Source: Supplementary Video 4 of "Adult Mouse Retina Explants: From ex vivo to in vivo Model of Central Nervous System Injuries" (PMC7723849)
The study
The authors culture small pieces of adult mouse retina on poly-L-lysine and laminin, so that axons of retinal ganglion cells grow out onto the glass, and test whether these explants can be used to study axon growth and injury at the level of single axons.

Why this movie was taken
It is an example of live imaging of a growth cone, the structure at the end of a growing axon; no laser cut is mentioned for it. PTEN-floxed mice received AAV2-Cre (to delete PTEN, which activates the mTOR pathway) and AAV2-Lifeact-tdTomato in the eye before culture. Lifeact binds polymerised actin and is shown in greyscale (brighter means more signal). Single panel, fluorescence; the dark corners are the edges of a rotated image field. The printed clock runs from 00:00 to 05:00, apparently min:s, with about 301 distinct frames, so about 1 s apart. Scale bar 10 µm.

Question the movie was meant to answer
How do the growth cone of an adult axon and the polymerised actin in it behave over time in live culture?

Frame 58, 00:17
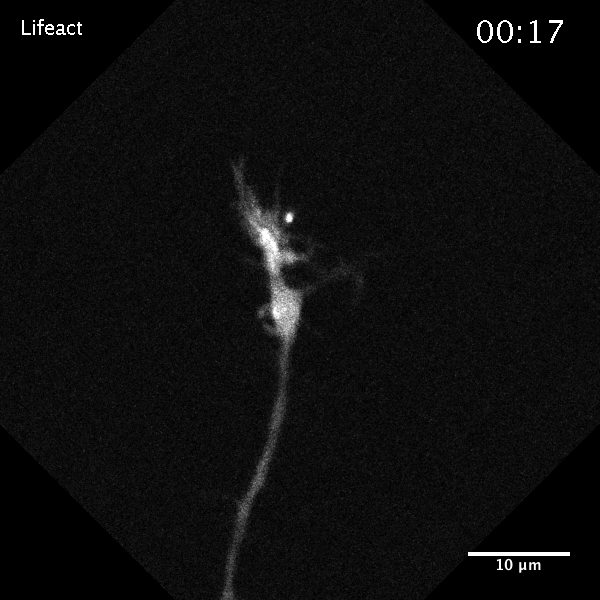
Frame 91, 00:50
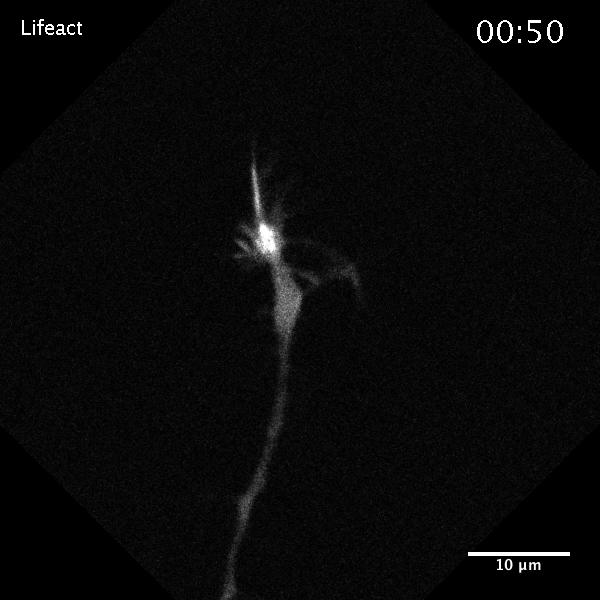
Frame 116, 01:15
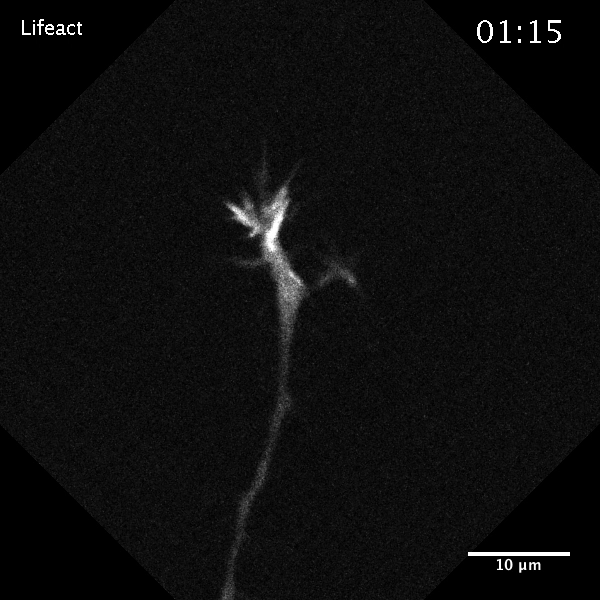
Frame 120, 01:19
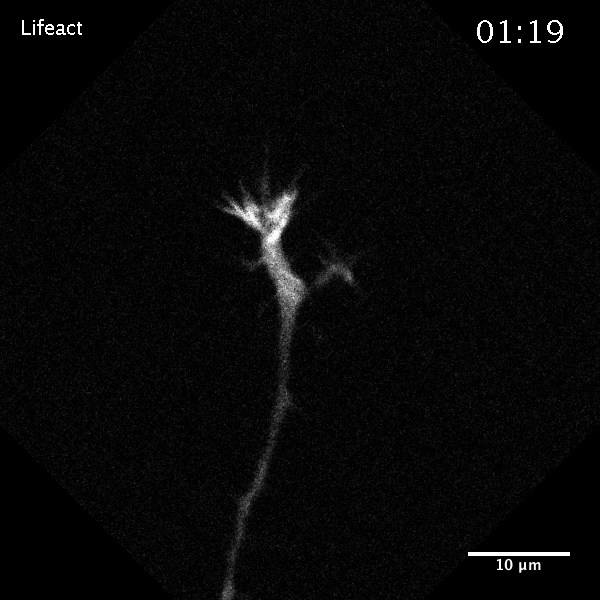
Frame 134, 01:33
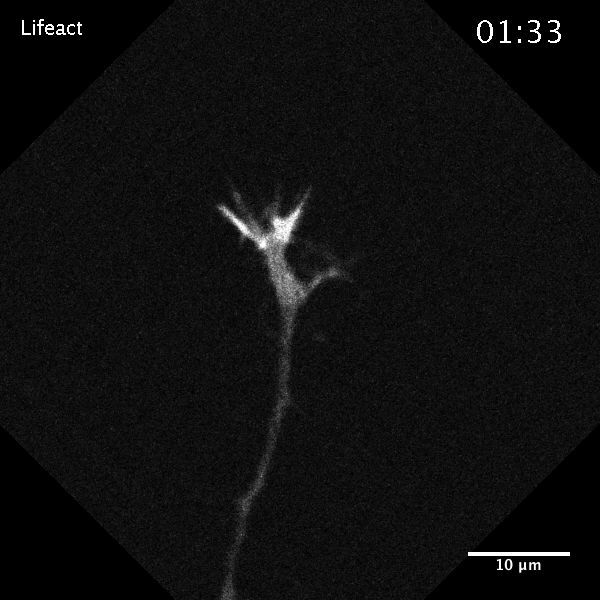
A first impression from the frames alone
Large filopodial swings are mostly clockwise in the displayed image, suggesting chiral rotation. Seen: the filopodium behind the 00:17 spot appears on the side of the sideways process by 00:25. The bundle on the opposite side swings toward the axis between 01:35 and 01:51. The arm on the sideways-process side rotates outward from 02:17 to 02:31. After the 02:51 spot, a bundle appears pointing back on that same side at 03:00. The central bundle bends the same way at 03:33-03:41, and a side spike points that way at 04:00. The outer bundle swings from sideways to forward between 04:34 and 05:00. All are clockwise as displayed. Counterexamples are the neighbouring bundle swinging outward around 03:17-03:26 and curling outward at 02:51. Known: growth cone filopodia of other neurons have been reported to rotate with a fixed handedness driven by myosin V, and goldfish retinal explants have been reported to extend neurites clockwise. Inference: several of the repeated sweeps and end-on spots may be one process, chiral rotation of dorsal filopodia in and out of focus, rather than random toppling. The notes treat them as separate events.

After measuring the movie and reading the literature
Growth-cone spikes swing mostly clockwise in one axon
In this five-minute film of one regrowing adult mouse retinal axon, the finger-like spikes at its tip sweep clockwise more often than counter-clockwise as displayed, but with one axon, no depth data and no check that the image was not mirrored, this cannot be called true handed rotation.

Whether this is handed rotation cannot be told: there is one growth cone, one focal plane, no documented image orientation and no perturbation.

A growth cone explores by throwing out filopodia, letting them sweep, and pulling them back. The first reader noticed that in this adult retinal axon the big sweeps mostly go one way, and proposed a chiral motor-driven rotation.

The bias is there as a projected motion in this one cone. By eye I list six clockwise and three counter-clockwise large swings, too few to test alone. A forward-right spike shortens to a bright spot at 00:17 and lies to the right by 00:24. The left bundle swings toward the axis after 01:26, the right arm swings outward at 02:17-02:31, and a second spike becomes an end-on spot followed by a process pointing back-right at 02:56-02:58. Streak tracks were more often clockwise in 10 of 10 overlapping settings, though only 2 of 10 reach p<0.05. A rotation fit that needs no pivot gave 0.47 degrees per second, positive in 19 of 20 time blocks. Synthetic rotation, time reversal and mirroring controls behaved.

Several measurements go against a rotation. The flow is mainly the left side moving forward and the right side moving back; the other component that a rotation requires is about a third as large, and its interval includes zero in the distal region. Local filament orientation shows no net turning. Centre and right-flank flow depend on the chosen pivot. Counter-swings occur at 02:40-02:51 and 03:09-03:25. Lopsided protrusion on one flank and retraction on the other could give the same sign without chirality.

There is no independent repeat. DIC Video 1 starts with the same swelling, side loop and shaft with which this movie ends; I infer it is the same growth cone filmed later, which I did not see stated in the passages read. There, tracks lean clockwise, flow is clockwise on the centre and right but not the left, and pivot-free rotation is zero. Video 2 shows no growth cone.

In the passages and Figure 4 the source paper does not discuss direction. Handed rotation is established elsewhere: right-screw rotation of embryonic mouse hippocampal growth cone filopodia (PMC5736583), and spinning Lifeact-labelled filopodia in other cells, with myosins V and X involved (PMC8960877).

Verdict: a clockwise bias in one axon, of untested cause; compatible with a known phenomenon but not evidence for it. The deciding test is many separate growth cones with z-stacks, documented orientation and myosin V perturbation.

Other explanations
1. True chiral (right-screw) rotation of raised filopodia, as published for embryonic mouse hippocampal neurons. For: steady sign; two raised end-on spots that then come down on the right (00:17-00:25, 02:31-02:58); published model of detached filopodia re-attaching on the right. Against: one axon, single plane, display handedness undocumented, null orientation measure, zero pivot-free rotation in Video 1. About 25%.

2. Rigid turning of the whole growth cone or stage drift. Against: mean sideways flow of the fan about zero (0.00 px/s, CI -0.09 to 0.10); centroid stays within x=264-275; shaft stable. About 3%.

3. Tracking or optical-flow artefact. Against: synthetic, reversed and mirrored controls behave. Fast topples (frames 60-65) may be missed by frame-to-frame flow but are visibly clockwise. About 5%.

4. Image mirrored in processing: would not remove the bias but would reverse its biological meaning. Video 1 overlays Video 4 better unmirrored (correlation 0.53 against 0.39), so the two share handedness; absolute handedness is unknown.

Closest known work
Nearest, opened: PMC5736583 (Tamada and Igarashi 2017), passages read. Same: growth cone filopodia with a fixed handedness, right-screw rotation plus retraction, in mouse neurons; rightward re-attachment on 2D substrates is proposed to cause clockwise neurite growth. Differs: embryonic day 15 hippocampal neurons, collagen gels, 8 growth cones, 3D kinematics. Left as new: only a projected clockwise bias in one adult, PTEN-deleted retinal axon.

Also opened: PMC8960877 (filopodia twist, 2022), passages read. Same: Lifeact-labelled filopodia that sweep and spin; of 68 tips 51% counter-clockwise seen from tip to cell body, 9% clockwise, 40% undetermined; reduced by myosin Va, Vb or X knock-down. Differs: tumour, HEK and stem cells in the passages read, and 3D.

Not read: Tamada et al. 2010 (J Cell Biol) and Heacock and Agranoff 1977 (clockwise neurites from retinal explants), seen only as references in PMC5736583; a guessed PMC id for the 2010 paper was unavailable. Searches for clockwise retinal neurite growth returned nothing on adult mouse retina.

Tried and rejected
- Whole-cone turning or stage drift: rejected.
- Optical-flow sign bias: rejected by time-reversed and mirrored runs.
- Filament-orientation change as a pivot-free readout: works on synthetic data but finds no bias; it counts against uniform rotation.
- Video 1 as an independent replicate: rejected, because its first frame shows the same swelling, left-hand loop and shaft as the last frame of Video 4. Its results are mixed: tracks CW over CCW in 8 of 8 settings (e.g. 14:8, 6:4, 13:0); pivot-based flow clockwise overall, centre and right, but not on the left; pivot-free rotation -0.04 deg per 2 s frame (-0.32 to 0.16). Its flow covers 218 of 252 frame pairs because of the time limit.
- Video 2: no growth cone in the frames viewed.

